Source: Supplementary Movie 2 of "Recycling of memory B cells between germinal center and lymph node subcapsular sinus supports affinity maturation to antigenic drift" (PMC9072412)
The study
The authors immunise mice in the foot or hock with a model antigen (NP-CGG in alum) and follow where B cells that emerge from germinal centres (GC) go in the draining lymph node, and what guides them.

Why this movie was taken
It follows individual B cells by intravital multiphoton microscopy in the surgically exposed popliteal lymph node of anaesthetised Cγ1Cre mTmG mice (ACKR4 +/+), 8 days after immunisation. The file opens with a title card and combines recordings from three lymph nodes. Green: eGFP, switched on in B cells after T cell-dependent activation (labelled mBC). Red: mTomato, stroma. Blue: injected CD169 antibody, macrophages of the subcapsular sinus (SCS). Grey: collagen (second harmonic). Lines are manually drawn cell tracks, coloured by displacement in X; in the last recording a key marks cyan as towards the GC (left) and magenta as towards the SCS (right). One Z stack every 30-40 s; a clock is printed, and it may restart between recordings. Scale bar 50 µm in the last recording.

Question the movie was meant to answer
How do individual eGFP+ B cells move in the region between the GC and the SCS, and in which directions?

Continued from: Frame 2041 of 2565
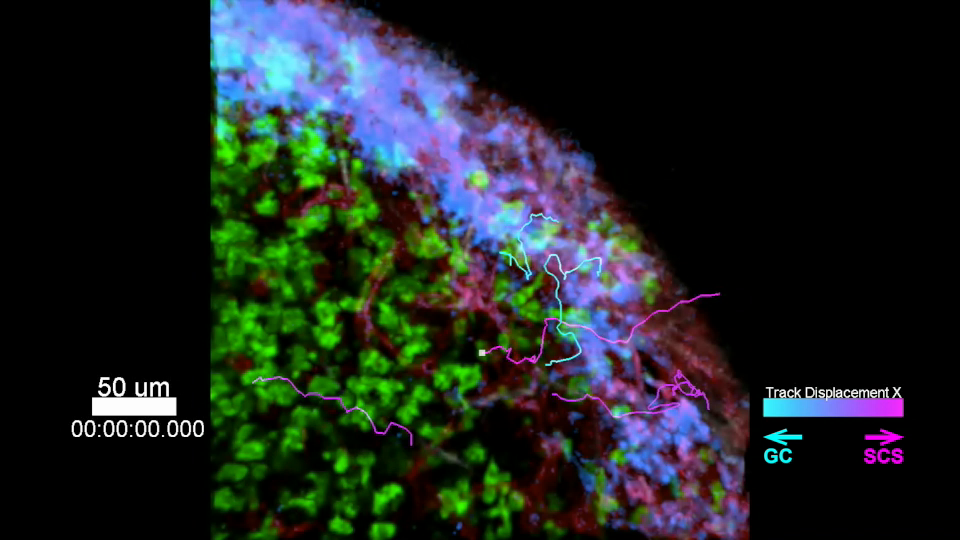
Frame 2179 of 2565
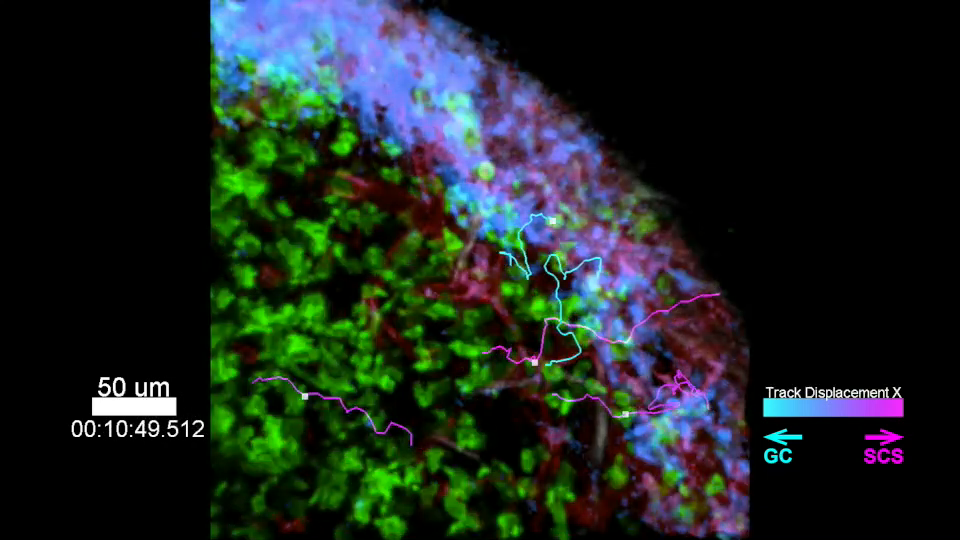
Three activated B cells now crawl outward at the same time, each at its own pace, so being in the same tissue does not impose one rhythm. The cell at the inner end of the longest track does start there: it gains about 30 µm in 9 min, then nearly halts in the rim from 8:25 to 10:49. It is still short of the macrophages, so the pause is not caused by arrival; it may be reorienting, since its track turns sharply ahead. Nearby, a second cell covers about 40 µm from 4 to 11 min, roughly 6 µm/min, and enters the edge of the CD169+ layer. A third keeps a similar pace within the deep mass, showing fast crawling there, though its short run cannot separate outward bias from persistence.

One rounded unmarked cell stays among the macrophages throughout, perhaps held by adhesion. A fourth track has just begun in that layer, its inward movement not yet shown. The changing mTomato+ strands probably reflect depth drift, not remodelling.

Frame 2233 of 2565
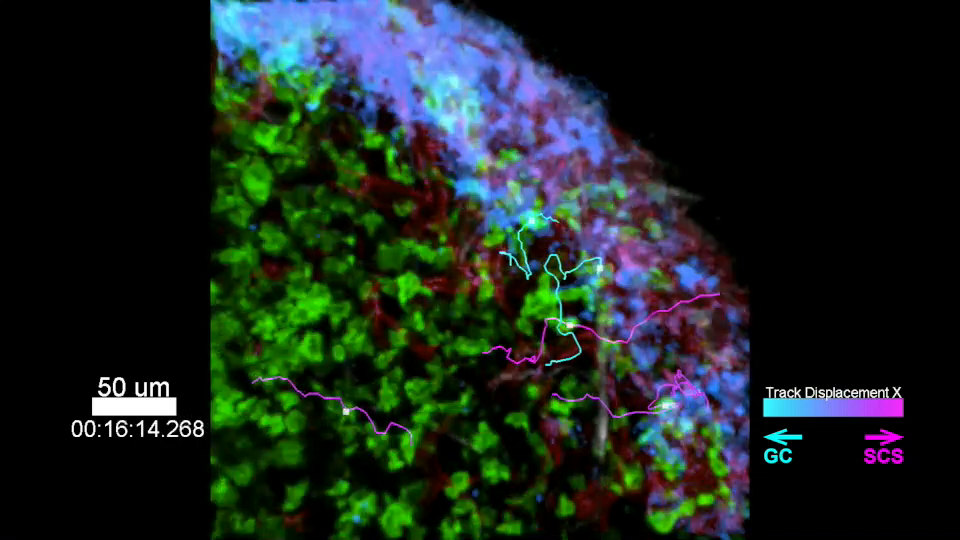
The activated B cells advance in bursts and pauses, so each cell's pace seems to depend on its own cycle of polarising and turning. The cell on the longest track ends its halt by turning sharply. It covers about 20 µm in under two minutes, slows for three while bending outward, then sets off again toward the macrophages. Rebuilding its leading edge probably costs that time, although a stromal obstacle could also stall it.

A second outward cell shows what arrival can mean: it moves about 30 µm deeper among the CD169+ macrophages by 14:26, then doubles back roughly 8 µm, starting its tangled track. The outward cue may be flat there, or the cell may be sampling antigen, which is not resolved.

The inward cell creeps only about 12 µm through the macrophage layer, and another inward-track cell waits at its start from about 13 min. The rounded cell I thought held by adhesion disappears after 14:26, by detaching or leaving the imaged depth.

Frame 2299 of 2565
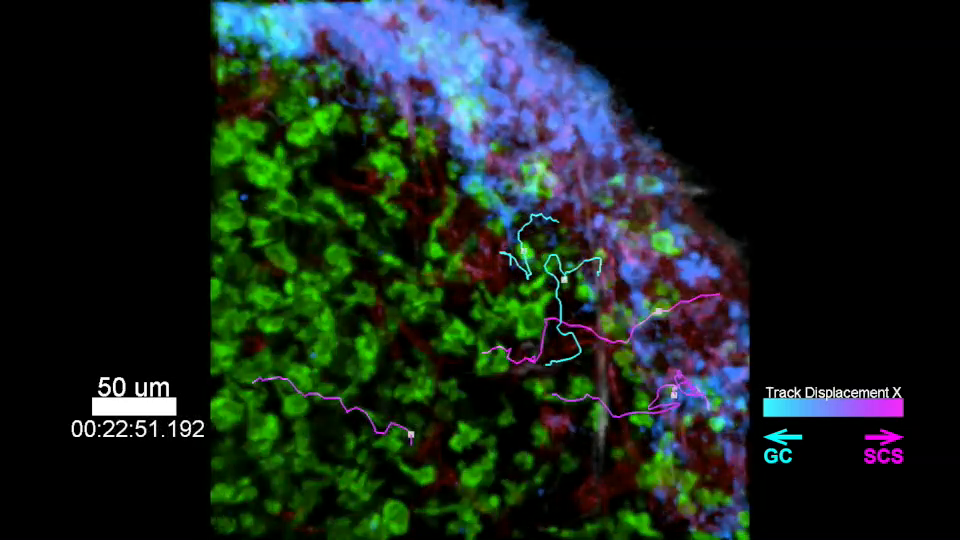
The activated B cells now make the fastest marked crossing in this node, while two others head inward, so traffic is truly simultaneous here. The cell on the longest track covers about 60 µm from 16 to 23 min, averaging roughly 9 µm/min, and enters the CD169+ layer. It slows at the bend between about 18:40 and 20:30, then speeds up on a new heading, supporting the idea that turning costs time, although depth movement is hidden in projection.

The inward cell that was waiting sets off after about 18:40 at nearly 6 µm/min. The other leaves the macrophage border at a steady 3 µm/min. The early outward arrival instead doubles back and returns within about 20 µm among the macrophages, a confined search that fits a flat cue, adhesion or antigen sampling.

The deep cell advances another 40 µm outward yet remains within the B cell mass. An unmarked cell stretches alongside an mTomato+ strand at the end, suggestive of stromal guidance but not a followed path.

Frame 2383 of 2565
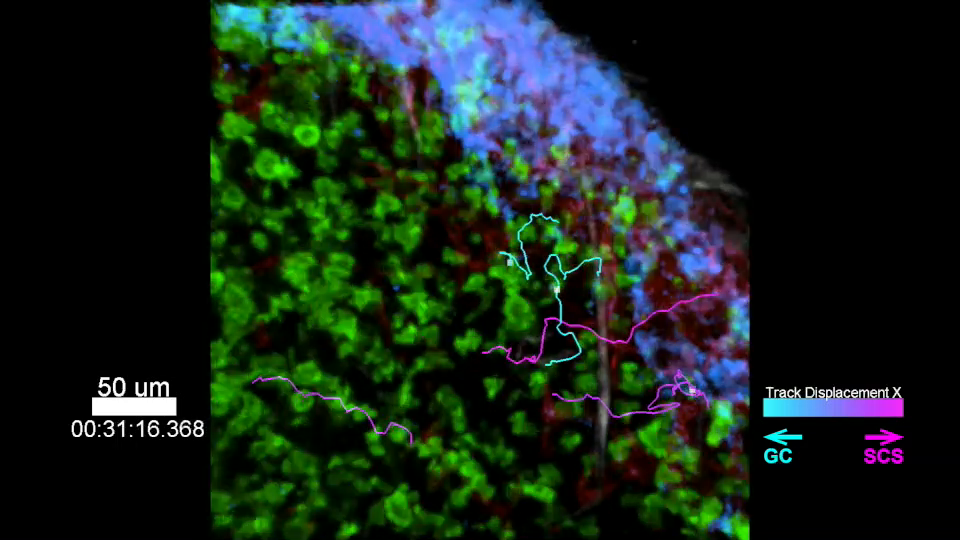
The activated B cells show here that turning need not slow them. One inward cell, already in the rim, crawls an almost complete loop of about 40 µm in 8 min, holding about 5 µm/min yet ending only 7-8 µm from where it began, then heads inward. My idea that turning costs time therefore applies to sharp turns, not to every change of direction. Looping at full speed suggests that its front stays polarised while guidance is locally weak or conflicting, though it may be skirting an unlabelled neighbour.

The other inward cell creeps about 16 µm along the macrophage border until 27 min, then turns sharply and runs roughly 20 µm in 3 min, before backing up slightly. The cell on the longest track goes about 37 µm farther through the CD169+ layer by 27 min, at nearly 9 µm/min, so macrophages do not necessarily halt arrivals; lumen entry is unresolved. The early arrival still searches within about 15 µm. The deep cell's track ends inside the B cell mass, leaving its destination unknown.

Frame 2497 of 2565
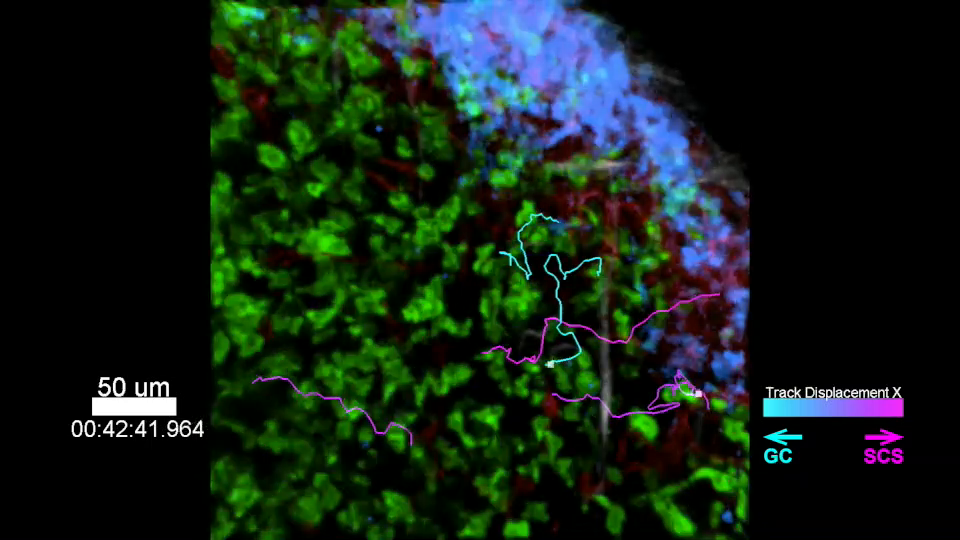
The activated B cells now split into one that keeps travelling and one that stays, though both remain motile. The inward cell that had looped covers about 60 µm of path in 11 min, averaging 5 µm/min, but moves mostly along the rim: its net progress toward the germinal centre side is only a few micrometres. It slows as it crosses the outward path of the longest track near 35-37 min, swings briefly back toward the sinus at about 8 µm/min, then turns inward again. The two cells used this spot some 20 min apart in opposing overall directions, which again favours cell-specific steering, although cues could have changed meanwhile.

The early arrival shuttles within about 17 µm beside the macrophages and ends only some 5 µm from where it began, extending its confined search to nearly half an hour. Repeated reversals argue against firm adhesion; antigen sampling or a local retention cue is possible. The shifted CD169+ layer probably reflects drift.

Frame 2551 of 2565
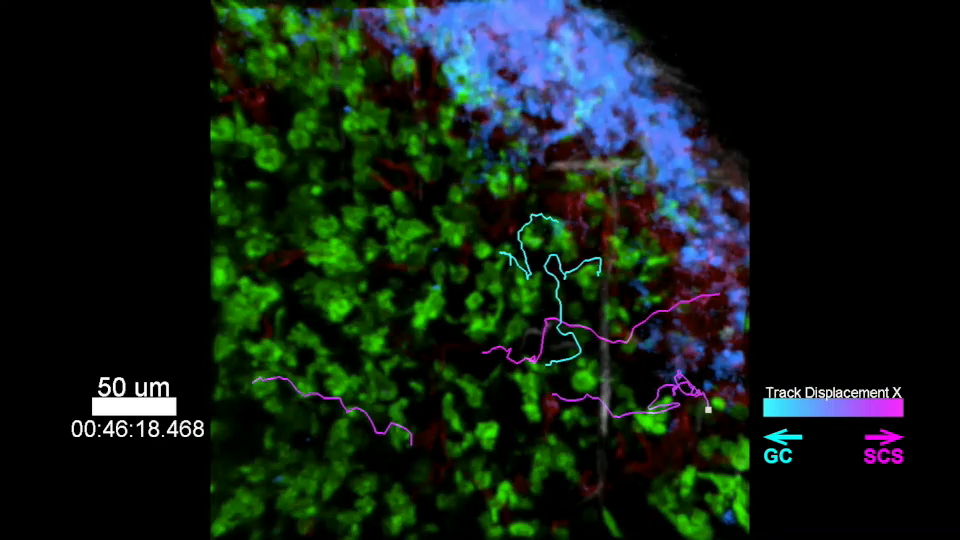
The activated B cell that had been searching beside the macrophages for half an hour now starts to leave its small area, so its stay was temporary. It barely moves until about 44:30, then runs roughly 10 µm in under two minutes, at 5-6 µm/min. It goes mainly along the CD169+ border, neither back toward the germinal centre nor clearly into the lumen. This weakens my division into one travelling and one staying cell: the same cell probably alternates between local search and directed runs as its polarity or local cues change, though so short a run could be one more loop.

The inward cell advances only 2-3 µm before its marking ends between 43:18 and 44:30, still short of the dense mass, so re-entry into the germinal centre is not shown. Unmarked cells deeper in the follicle keep changing shape, while the dimming there probably reflects depth drift. The clock holds at 46:18, so the final stillness is not arrest.

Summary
Activated B cells occupy the span from the germinal centre, across a narrow follicle rim, to the CD169+ macrophages of the sinus. They crawl amoeboidly, probably steered by chemokine or lipid cues that are not visible here. In the first recording, cells cross both ways, mostly averaging 3-5 µm/min. One comes about 110 µm inward between 27 and 61 min, passing within about 10 µm of an outward cell, while others cross some 90-115 µm outward. In the second, a cell runs along the underside of the macrophage layer for 13 min and then turns inward, another crosses about 110 µm from that layer to the deep B cell mass by 26 min, and a third reaches the border at 28-42 min. A slow outward cell stays beneath the macrophages until about 55 min. Another skirts the border at 55-66 min before turning inward, as a further cell crosses about 70 µm outward at 61-71 min. In the third, a cell crosses the rim and passes through the macrophage layer by 27 min, with bursts near 9 µm/min. Two others head inward meanwhile, and an early arrival searches locally for half an hour before moving off at 44-46 min.

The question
The movie answers this partly. It clearly shows individual activated B cells moving both toward the sinus and toward the germinal centre, in all three recordings and at overlapping times (frames 463, 787, 1273, 1531, 1855, 2299). They move at roughly 2-9 µm/min, well above the slow tissue drift, with pauses, loops and reversals (2233, 2383, 2497), and some travel along the sinus border (1273, 1855). The balance of traffic stays open because the tracks are hand-picked and coloured by net displacement. No cell is followed all the way from inside the germinal centre to the sinus and back. Re-entry into the germinal centre, entry into the lumen and memory identity are not established.

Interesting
1. Cells moving in opposite directions use the same corridor, some at the same time and within about 10 µm of each other (787) and others about 20 min apart (2497). This could mean that each cell's receptor state sets its direction. I am moderately sure; cues could also vary locally or in time. Imaging mixed control and receptor-deficient B cells (for example EBI2, CXCR5 or CCR7) in one node would test it.

2. At the macrophage border, cells skirt it, stall, search or pass through (1273, 1531, 2383, 2551). The behaviour is well supported, but antigen sampling is a guess. Labelled antigen, with B cells of other specificity or macrophage depletion, would show whether halts depend on antigen.

3. Rounded cells appear in changing places near the capsule (1273, 1531, 1897), perhaps crawling or carried by lymph inside the sinus. The authors track such cells inside the sinus of ACKR4-deficient nodes in another movie of the paper, but here I am unsure, because depth drift could mimic this. A lymph-borne tracer, a LYVE-1 label and faster 3D imaging would place them relative to the lumen.

